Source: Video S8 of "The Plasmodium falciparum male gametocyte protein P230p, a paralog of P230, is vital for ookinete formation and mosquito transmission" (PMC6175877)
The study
The authors disrupt genes of the 6-cysteine protein family in the human parasite Plasmodium falciparum and the rodent parasite P. berghei, and test what these proteins do in gametocytes, gametes and mosquito stages.

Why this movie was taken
It belongs to the set S7-S12, cited for P. berghei ANKA lacking both P230 and P230p (PbΔp230Δp230p). The caption gives only the number, so it is unsure whether this file shows the double mutant or a comparison line such as wild type. Per the methods, a little tail blood from an infected mouse is diluted in activation medium and examined about 12-20 min later in a Bürker counting chamber. Live transmitted light, no fluorescent marker; single panel. Most cells in view are red blood cells; the pale straight lines are probably the chamber grid. No clock or scale bar is printed; the frame interval is not given.

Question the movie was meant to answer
How do activated male gametocytes of this parasite behave towards the surrounding red blood cells, and do the cells' contacts change over time?

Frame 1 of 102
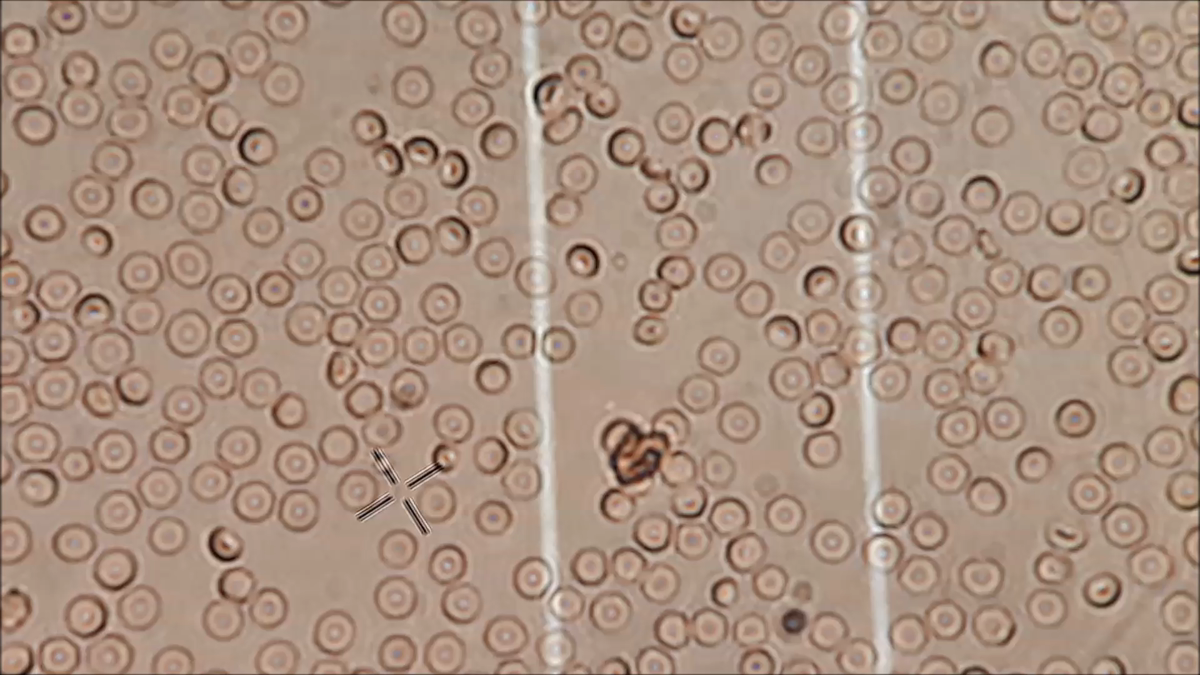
An activated male gametocyte has probably gathered several red blood cells around itself: one tight clump of about four to six cells, overlapping and with dark, distorted outlines, stands out from a field of mostly single, round cells. Nearly all of those are uninfected mouse erythrocytes settled in the chamber, and where they touch they mostly lie side by side, so general stickiness does not readily explain the clump.

Cooling, raised pH and xanthurenic acid normally activate the gametocyte. In about 10-15 minutes a male replicates its DNA three times, builds axonemes, leaves its host cell and releases up to eight whip-like gametes (exflagellation). The emerging gametes commonly attach to neighbouring red cells, forming an exflagellation centre. The 6-cysteine protein P230 sits on the gamete surface. In P. falciparum, males lacking it exflagellate but bind red cells poorly, whereas in P. berghei males lacking P230 alone formed centres about as often as wild type (80% against 85%; PMC2851734). The open question is therefore whether its paralog P230p covers for it here, and the movie can show how contacts hold, though the line shown is uncertain.

Neither the male nor its flagella can be resolved in this frame, and a still cannot show beating. A passive aggregate therefore remains possible; red cells being tugged, bent or dragged by the clump would argue for a living centre.

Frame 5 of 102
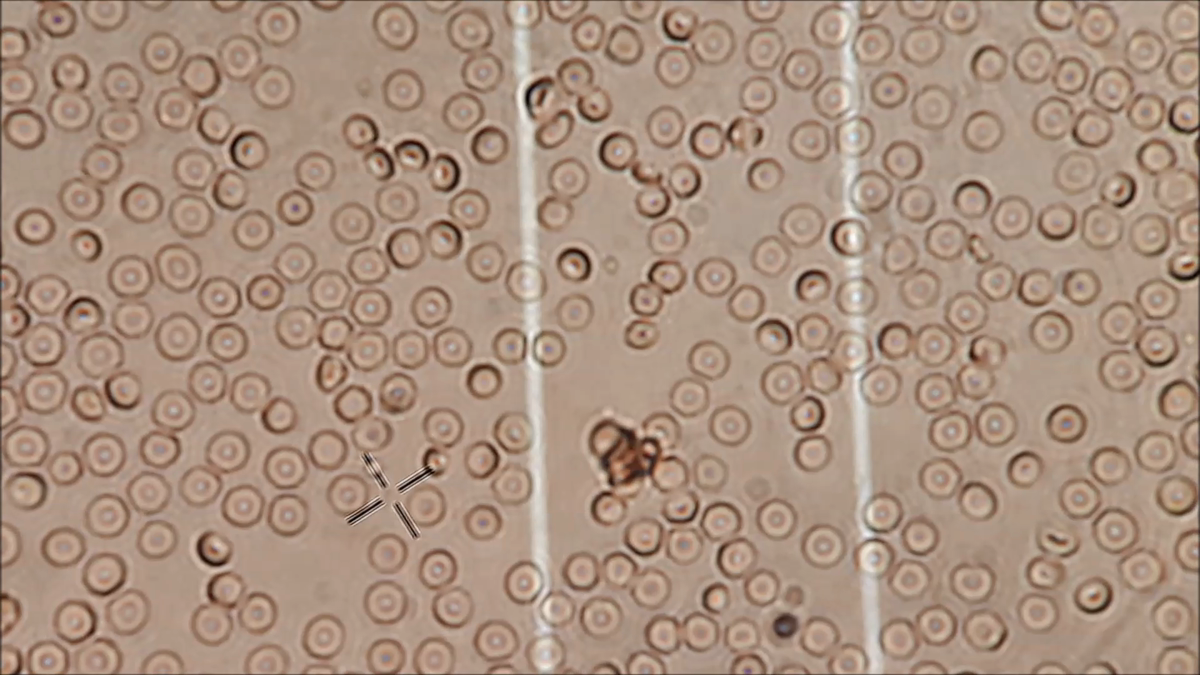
The clump is being worked from inside, which favours a living exflagellation centre over a passive aggregate. Between the last two time points its red cells change arrangement: the dark, folded outlines at its core take a new shape, and one cell on its outer side now shows a broader, rounder face. Single red cells a cell's width or two away keep their spacing and shape, and they shift only together with the chamber grid, so that shift is stage or camera movement. Flow or Brownian jostling should have disturbed these free cells too.

The force probably comes from dynein-driven beating of male gametes, still tethered to the parent cell and stuck to the red-cell membranes, which bends and turns these pliable cells. No flagellum is resolved, so this remains an inference. The clump neither visibly gains nor loses a cell, so its contacts withstand the pulling over this short interval, whichever parasite line this is.

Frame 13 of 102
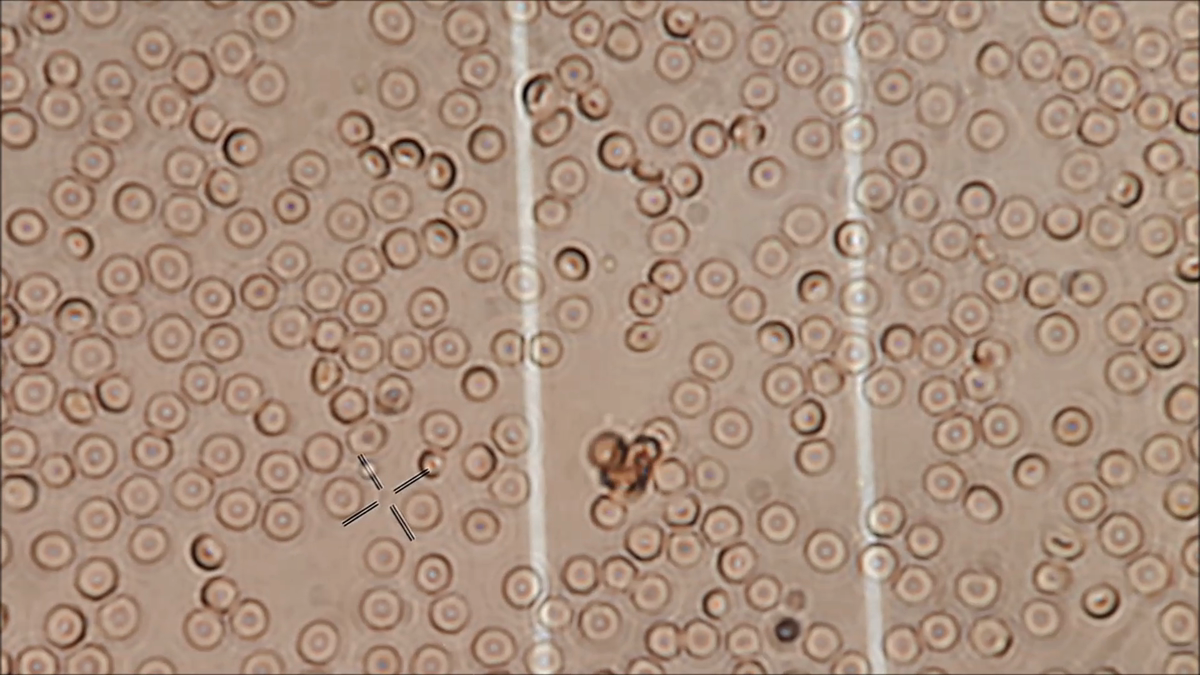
The clump's engine is still running: its dark core takes a different shape at nearly every time point, without settling, as expected if tethered male gametes keep beating against attached red cells. By now the core has opened into a notched form, with a rounder cell on one flank and strongly folded cells on the other, where earlier it was more compact. The same cells seem to be tilted and bent rather than exchanged, and none visibly leaves or joins.

The clump stays put while it churns, so the pulls probably act in varying directions and largely cancel, with the load of several red cells adding drag. The pale, round cells touching its edge barely move or deform. They are probably just neighbours, not bound, so proximity alone does not capture a red cell; a firm membrane contact seems to be needed. The slight spreading of cells across the whole field is shared by the grid, so it is not the centre pushing them away.

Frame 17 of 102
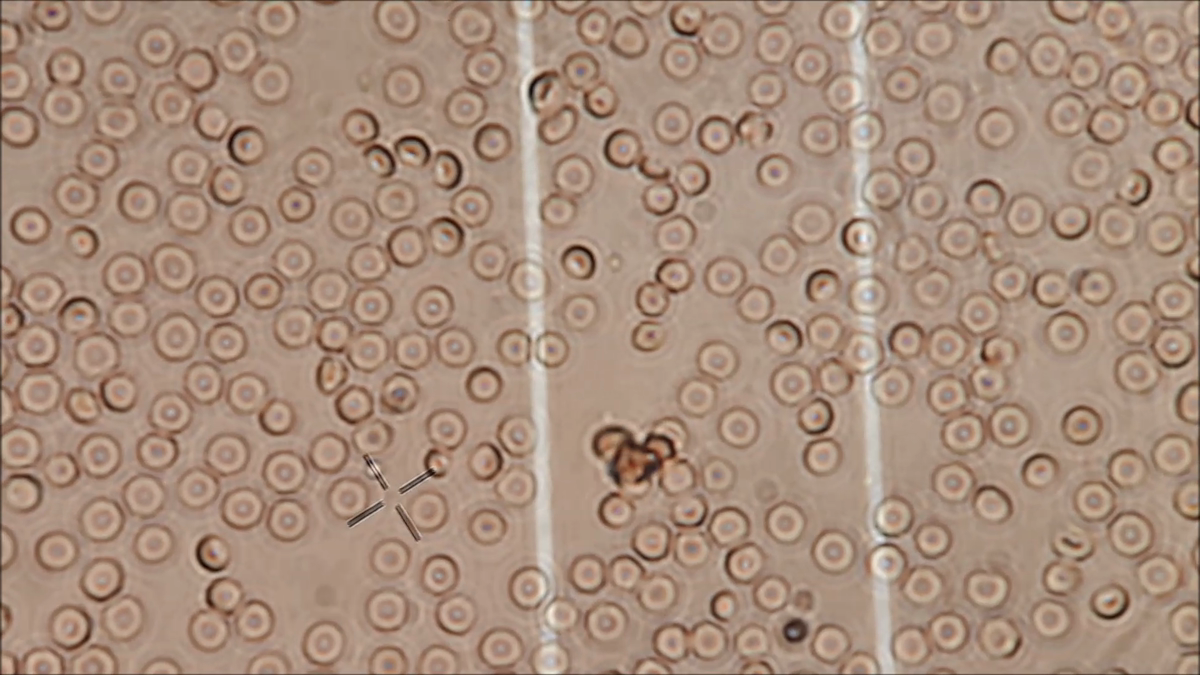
The attached red cells are being worked unevenly, as though separate gametes pull on them out of step. The folded cell on one flank of the core changes outline from one time point to the next, briefly showing a ring-like face before folding again. The rounder cell on the opposite flank holds its broad face for most of the interval, then looks narrower and darker-edged at the end, probably because it has tilted. Between them, the core has drawn into a more compact knot, with the two cells as side lobes.

These cells turn and bend yet stay in the clump, so the bonds probably act as flexible anchors. The elastic spectrin skeleton beneath the red-cell membrane would let a cell deform under a beat and recover. I see no capture, release or gamete swimming free, and the pale bordering cells remain undisturbed. Contacts therefore persist, but this short interval cannot show how long they last or which surface protein holds them.

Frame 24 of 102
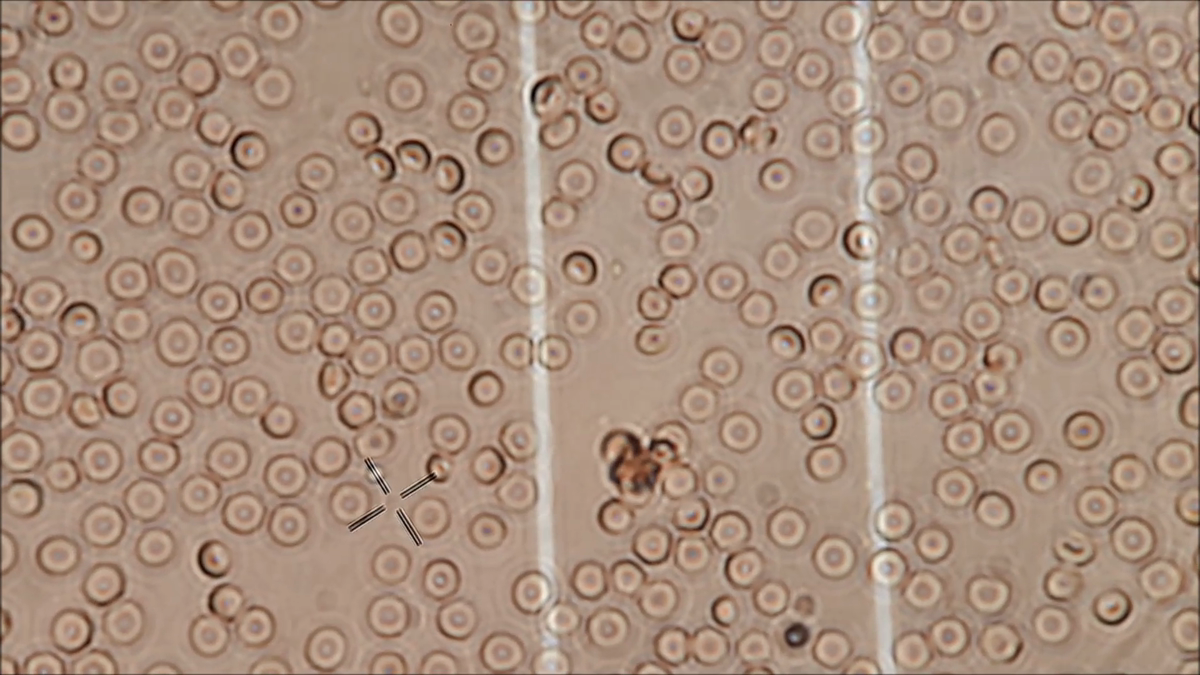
The exflagellation centre keeps working its attached red cells without losing its grip, and the changes partly reverse. The folded cell on one flank flattens, opens briefly into a ring-like face, then arches over again. The rounder cell opposite regains a broad face, then ends narrower and closer to the core, beyond the slight shift shared with the grid. Its contact has therefore probably been pulled inward or tilted, not peeled away.

Such back-and-forth deformation fits repeated axonemal beating against elastic membranes better than steady tightening of a clot, although the gametes are still unresolved. The beat cycle itself cannot be read at this unknown frame interval.

The same main cells remain together, and the pale bordering cells keep their places and shapes. No gamete is seen swimming free. Earlier work already showed that P. berghei males lacking P230 form such centres normally (PMC2851734). If this is the double mutant, the movie would add that P230p is not simply standing in for P230 in red-cell attachment; if it is a comparison line, it says nothing about that requirement.

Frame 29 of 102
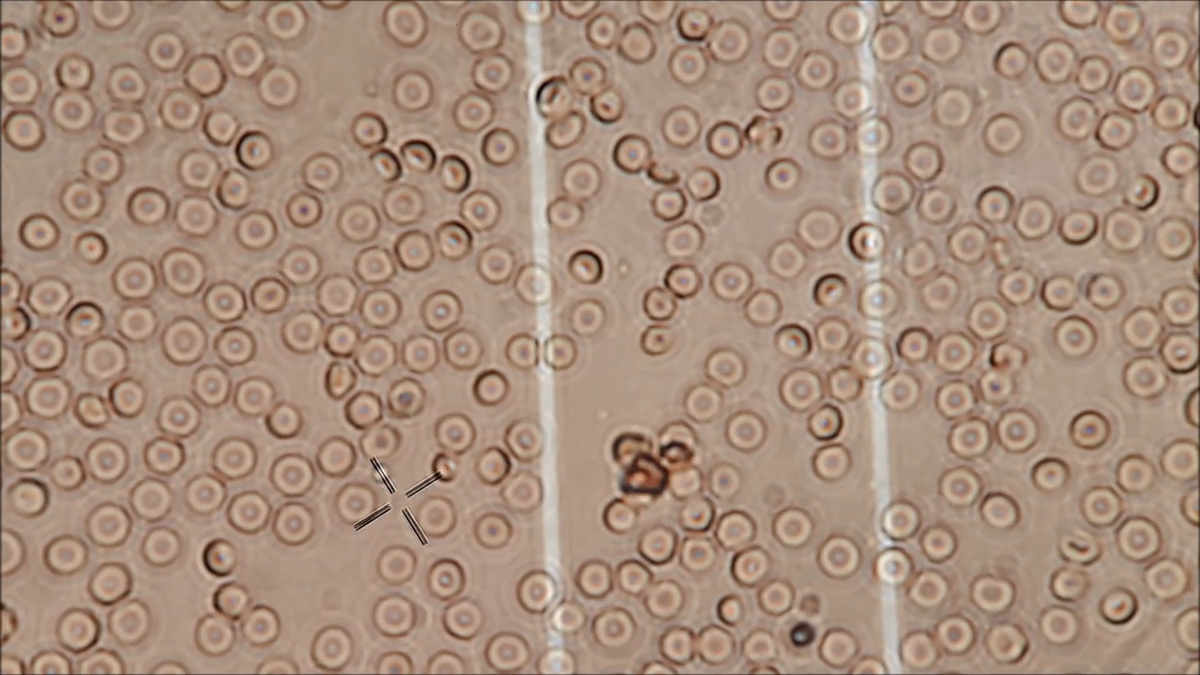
The exflagellation centre is now straining its core cells into a more angular form. The mottled, uneven core resolves over this interval into a compact, sharp-edged body with a paler middle, box-like and then more wedge-shaped. A free red cell rounds up because its membrane tension is even, so corners suggest local pulling, probably where beating gametes or neighbouring cells are attached. Overlapping cells seen tilted could give a similar outline, and no gamete is resolved to decide between them.

The side cells respond differently. The rounder one first shows a broad face, then flattens into a dark-edged cap against the core. The folded one opposite changes from an arch to a small closed ring and stays roughly so. The angular core also persists over the last few time points while still changing, so the load may be sustained for a while as well as oscillating.

No attached cell is lost, and the pale bordering cells remain undisturbed, so the contacts still hold.

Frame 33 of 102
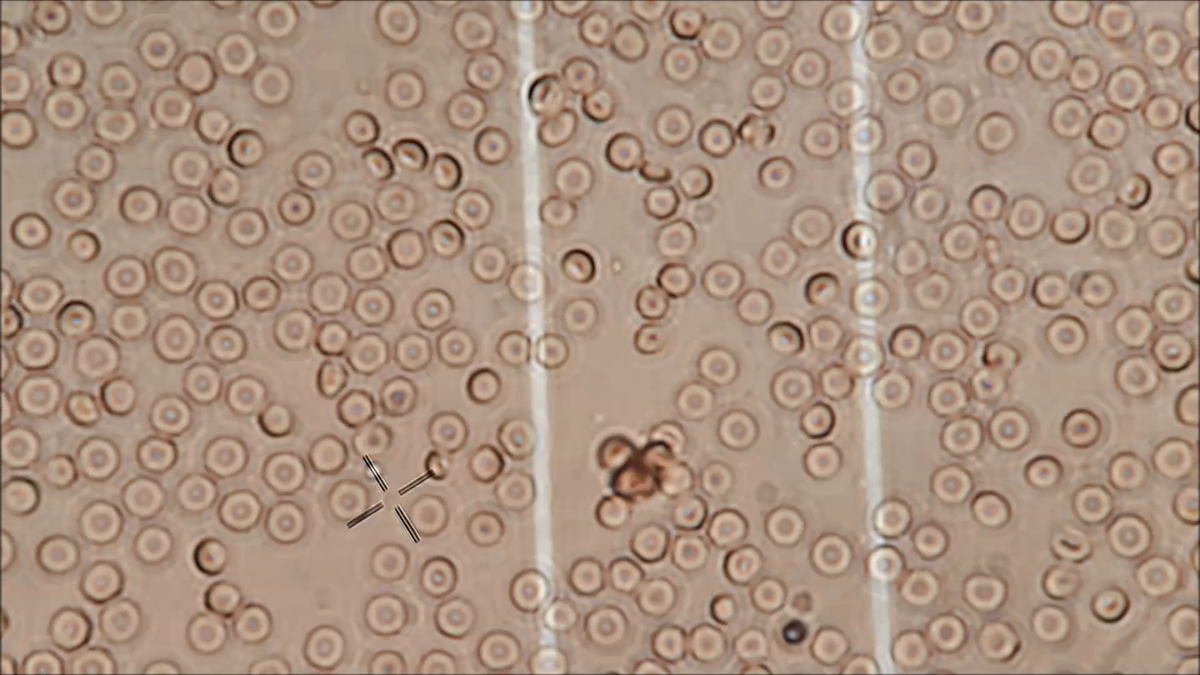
The exflagellation centre's strained core yields and spreads: its sharp wedge loses its corners within a time point or two, while a dark, mottled part fans out over the edge of a pale neighbour. By the end that part has largely drawn back, and the core is a rounder cell body whose dark edges meet those of the two side cells in a cross-like figure. The angular form was therefore one phase of the churning, which weakens my earlier suggestion of a longer-held load. Probably the direction of pull changed and the elastic red-cell membranes partly recovered, although tilting of overlapping cells could contribute.

The side cells change with it. The rounder one opens from a flattened cap back to a broad face, while the folded one goes from a closed ring to an arch drawn in toward the core. The meeting point of the dark edges may be where the cells are held, perhaps by the parent male or its gametes, but neither is resolved.

The same cells stay attached, and the neighbour that was briefly covered is not carried along. The core's edge away from the side cells ends roughly a fifth of a red-cell width further out while the nearby free cells hold still, so the pulls do not fully cancel, or the core has tilted that way. Repeated deformation has still not broken these contacts.

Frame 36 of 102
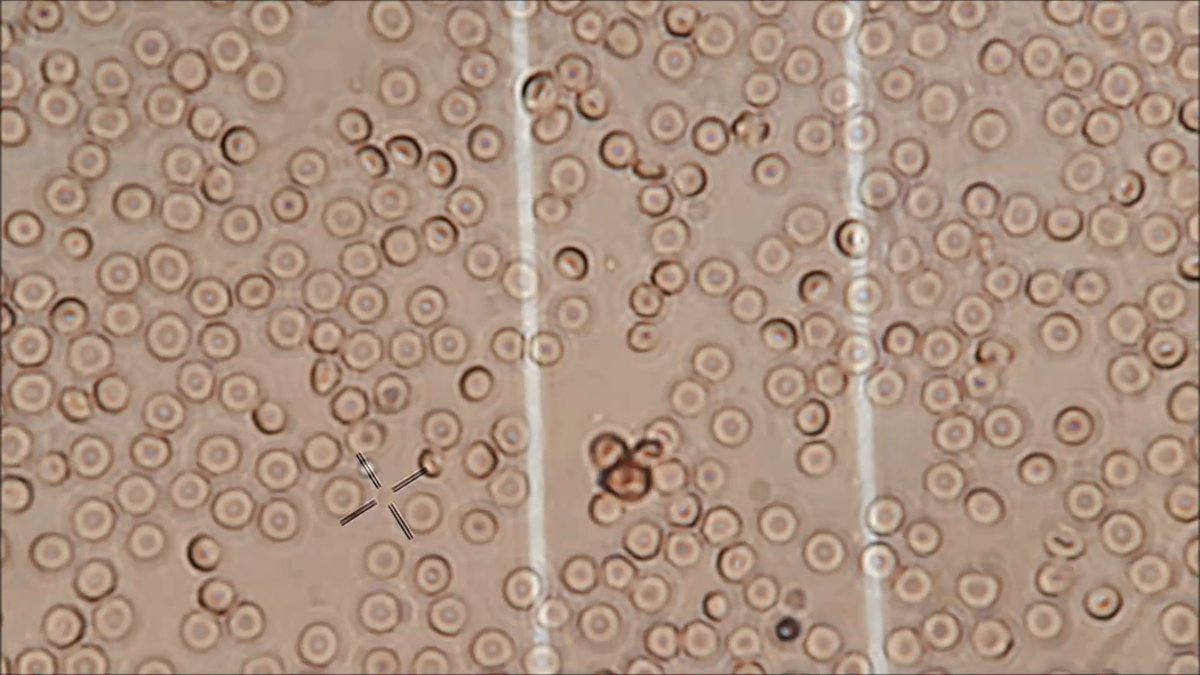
The exflagellation centre now pulls mainly on its folded cell while the rounder one is largely spared. The folded cell, an arch leaning on the core, lifts clear, narrows to a thin curved band and ends curled like a hook, attached only at its inner end. The core sharpens into a point on its outer side for one time point, then rounds off again, while the rounder cell keeps a broad face throughout. Such unequal loading fits separate gametes pulling on different cells, though none is resolved and the hook may partly be a thin cell seen edge-on.

The dark edges of all three cells still converge on the same small junction while their free ends change shape. This supports a shared anchoring site, probably the parent male or its bundled gametes. The pale neighbour that the core had spread over is now fully uncovered, round and essentially unmoved, so overlap alone had not bound it. The hook still lies across part of another pale neighbour, so that contact is not yet tested. No attached cell is lost.

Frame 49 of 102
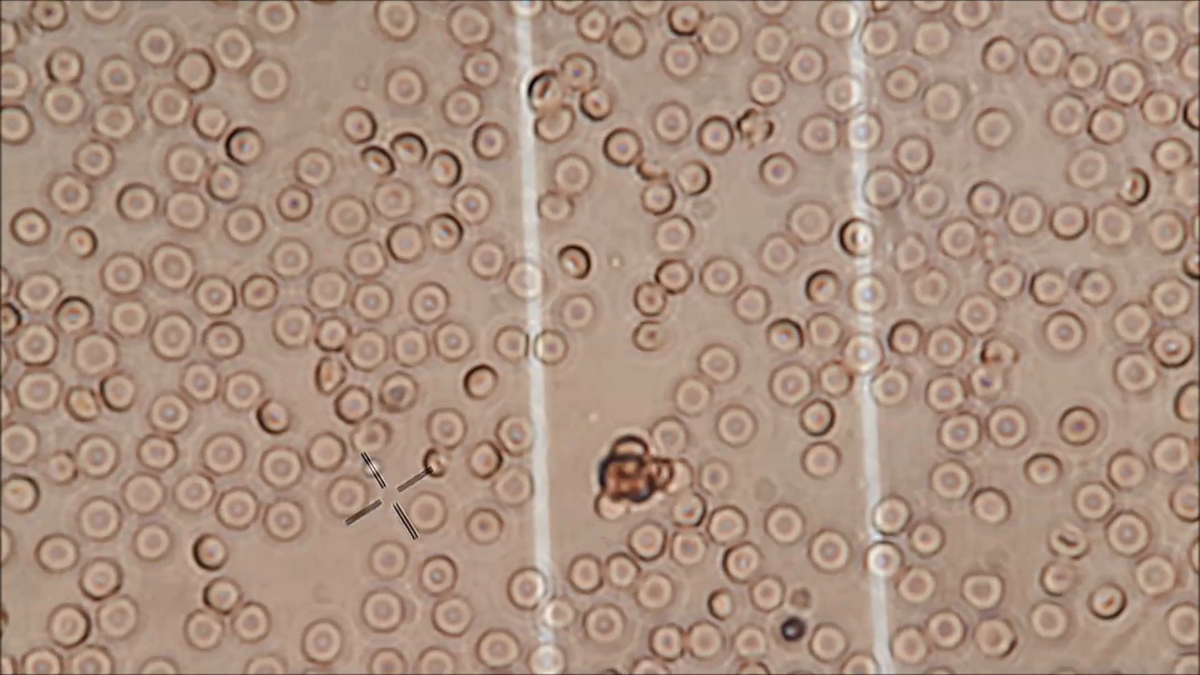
The exflagellation centre has swivelled as a unit: the rounder and folded cells both move the same way around the core, by roughly an eighth of a turn, without detaching. The folded cell goes first, its hook collapsing against the core and sliding to the side while the core sharpens briefly into a wedge. The rounder cell follows, narrowing and then arching over the core as a dark-edged cap. Off-centre gamete beats probably add up to a net torque here, turning the parent cell and its attached red cells together, although no gamete is resolved.

The cross-like junction is no longer visible in the compact, lobed core. My single shared anchor is therefore less secure; it may be hidden, or there may be several attachment sites.

The pulls also do not cancel: the centre shifts about a fifth of a red-cell width as it turns, and its core comes to lie over the pale neighbour on the side away from the rounder cell. That neighbour edges slightly toward the core while free cells nearby hold still, so it may be loosely coupled, or merely tilted by the core on top of it. The folded cell now overlaps a different pale neighbour, which stays round and in place, while the one it previously overlapped remains behind, free. The attached cells thus keep their partners through turning as well as bending.

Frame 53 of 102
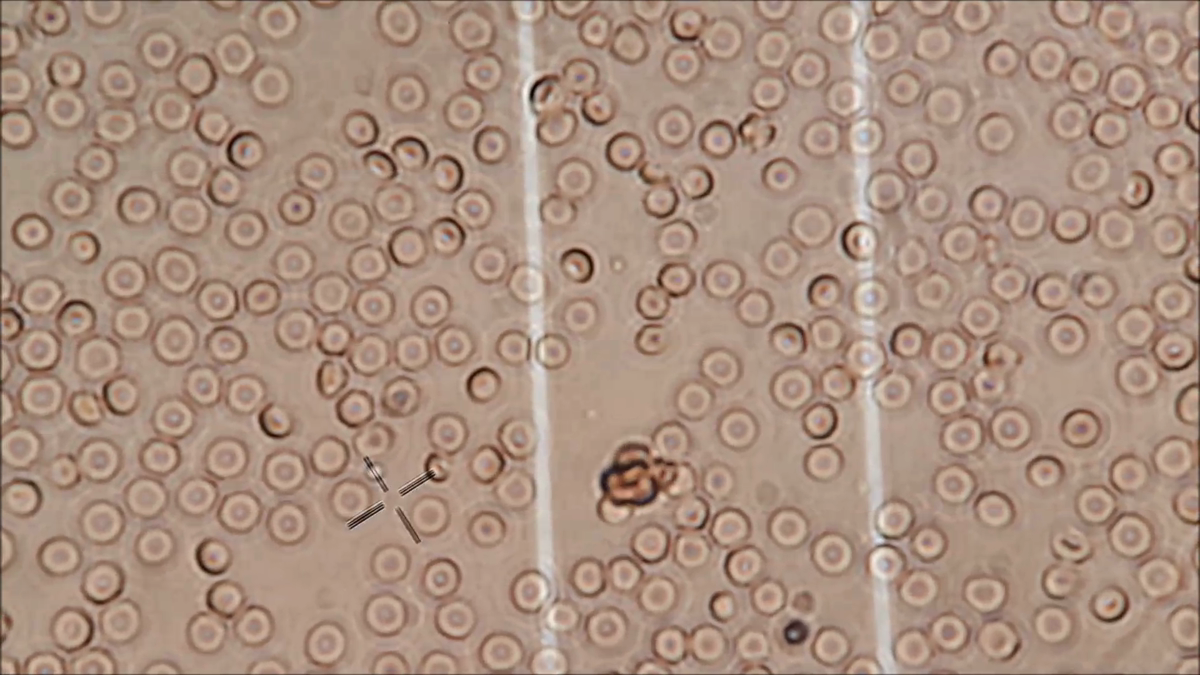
The exflagellation centre stops swivelling over this interval and goes back to reshaping its cells in place. The core changes steadily from a compact, lobed body to a flatter oval with a narrow, slit-like middle, dark-edged on the side away from the rounder cell. That cell stays on the same side of the core, but its crisp cap breaks up into a fainter, mottled outline pressed against the core, probably because it is tilting or being drawn over it. The folded cell stays alongside as a small loop that narrows and reopens.

The earlier turn is held rather than reversed, so the net torque has probably fallen while local pulling continues. This would fit gametes beating out of step, their turning forces adding up only at times, though none is resolved.

No cell joins or leaves, and the pale neighbours keep their shape and place, including the one beneath the folded cell. Continued contact with the centre has still not recruited it.

